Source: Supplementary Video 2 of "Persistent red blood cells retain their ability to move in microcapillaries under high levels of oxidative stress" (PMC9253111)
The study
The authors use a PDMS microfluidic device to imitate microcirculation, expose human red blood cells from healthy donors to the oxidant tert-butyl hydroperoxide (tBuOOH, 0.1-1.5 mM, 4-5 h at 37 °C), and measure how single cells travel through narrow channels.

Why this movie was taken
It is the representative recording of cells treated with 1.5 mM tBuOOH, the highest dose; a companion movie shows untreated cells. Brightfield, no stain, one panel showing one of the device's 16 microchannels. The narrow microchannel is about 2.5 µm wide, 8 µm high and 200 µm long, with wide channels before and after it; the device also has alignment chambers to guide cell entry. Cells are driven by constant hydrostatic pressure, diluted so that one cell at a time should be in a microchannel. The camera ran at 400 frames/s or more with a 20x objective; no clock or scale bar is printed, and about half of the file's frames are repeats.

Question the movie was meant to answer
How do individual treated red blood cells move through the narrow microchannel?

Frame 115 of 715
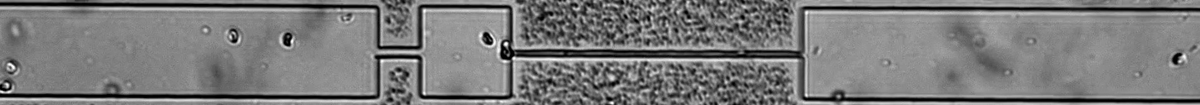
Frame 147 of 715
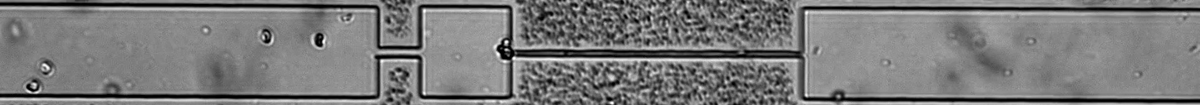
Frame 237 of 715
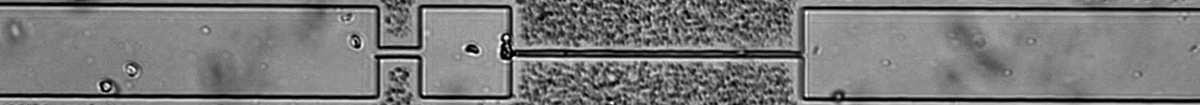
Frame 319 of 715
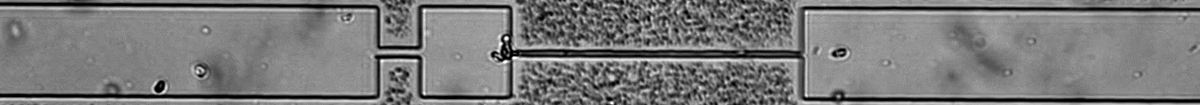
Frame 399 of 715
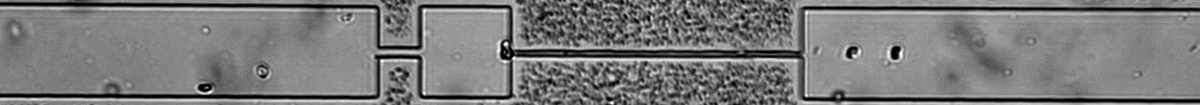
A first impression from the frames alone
Two later cells overtake a cell already wedged in the slit's mouth. Frames: from about frame 164 a short tip sits in the opening. Two later cells (entering about frames 259-273 and 319-333) go through while the cluster and tip look the same before and after (compare 245 with 286, and 307 with 347). The wedged cell is released only at about frame 385. Known: the slit is about 2.5 µm wide but 8 µm high. Inference: the wedged cell probably fills only part of the height, and the others pass above or below it in the depth the camera cannot see. Retention would then not mean occlusion, and the 'one cell at a time' assumption would fail. First in would also not be first out, which matters if transit times are assigned by order. The alternative is an identity swap, with each newcomer taking the wedged position and freeing its predecessor.

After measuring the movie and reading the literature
Two red cells pass one wedged cell
In one movie of oxidant-treated red blood cells, one cell stuck in a narrow slit's mouth for about a third of a second let flow continue, and both cells that arrived meanwhile appear to have gone through before it.

What cannot be shown comes first. The file has no label and no side view, so cell identity and the route through the depth are inferred. Matching cells by size and darkness before and after the slit failed on a cell of known identity.

What is seen: a small cluster sits at the slit mouth from frame 1. At about 123 cell A joins it, pushes its bright spot 6.6 px and slowly feeds a tongue into the slit. A cell leaves at 385, about 129 camera frames later. Two cells arrive in between, B at about 259 and C at about 319. Both drain into the slit within about five camera frames. So there is one wedged cell and 2 of 2 newcomers pass.

Did they overtake A or replace it? The bright spot shifts only 0.1-0.2 px across each entry and snaps back only at 385; the tip ends 1 px further on. The upper cluster keeps its dark area while the newcomer's lower lobe swells and vanishes. Flow, read from free cells in the wide channels, is 0.98-0.99 of its prior value after B and 0.90-0.96 after C, then jumps 1.27- to 1.76-fold at 385. A replacement would have to copy this state almost at once, twice. Against this, A's tip is hidden for three to four camera frames each time, and the cluster match across C is slightly below its comparator (0.964 v 0.969). I put overtaking at 85%.

The wedge is leaky: flow falls about 10% at first and about 40% before release. B and C cross at 14.3 and 12.0 px per file frame, against 17-18.7 for three cells crossing without A at the mouth. Reduced flow is enough to explain this, but with two cells stiffness is not excluded. Passage through spare height fits the 2.5 by 8 µm slit and is untested.

The untreated movie has no wedged cell, so it is no test.

The paper calls a cell standing ten frames at the entrance an occlusion, 76% of cases at this dose. Its velocity plot pools cells and shows no order. I found no mention of overtaking. Velocities are normalised to wide-channel flow, which should remove much of the slowing, so the main conclusion is not challenged. Cells raising vessel resistance is known. Passing a blocked cell is, from memory, known in malaria devices, but that paper was unavailable. The result is real but small: a qualification of the word 'occlusion' from one event.

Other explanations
1) Identity swap (newcomer takes A's place and frees it): about 10%. For: hidden tip for 3-4 camera frames per event; appearance matching cannot exclude it; small changes across C. Against: the successor must copy tip length, spot height, cluster texture and flow within 1-2 camera frames, in 2 of 2 events, whereas A took tens of camera frames to get there.
2) The tip belongs to a resident cell, not A: about 5%. Against: no tip before 123 and the cluster reverts at 385 (r=0.996). Overtaking would still hold.
3) Repeated/spliced frames or drift: under 2%; walls static, kymographs continuous.
4) Newcomers nudge the tip: open; 1 px per passage against creep of 1 px per 20-60 file frames.
5) B and C are slow because damaged: not excluded (2 cells v 3). Their speed (65-84% of cells crossing without A) roughly follows the wide-channel flow at those times (0.77-0.88 for B, about 0.70 for C), so reduced flow is sufficient but cause is not shown.

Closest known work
Nearest opened: PMC9253111, the source paper: same wedging, called occlusion. Left over: the overtaking and the residual flow.
PMC9963977 (opened, keyword passages): sickled or heated red cells block spleen-like micro-slits; slits counted open or blocked. No passage past a held cell in the passages read.
PMC5747476 (opened, keyword passages): in zebrafish vessels each cell adds resistance and slows flow. Same principle as the slowing; no wedged cell overtaken in the passages read.
PMC6990122 (opened, keyword passages): review citing Shelby 2003 (PMC299747). From memory that paper shows normal cells squeezing past blocked infected cells; it is not in the open collection (a check used a wrong id), so this is a lead only and could remove the novelty.
PMC9452903, PMC6187685: search openings only.

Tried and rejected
Upstream/downstream identity match by area and darkness: failed on known cell D, so not used. First control kymograph used wrong rows, redone. Automatic slit-speed fit failed for E; peak positions used. Raw cluster correlation is weak, because an approaching cell's halo enters the crop. Tip estimate is quantised to about 1 px and misses the shallow tip before about 185. Nearest-paper check of Shelby 2003 could not be made.

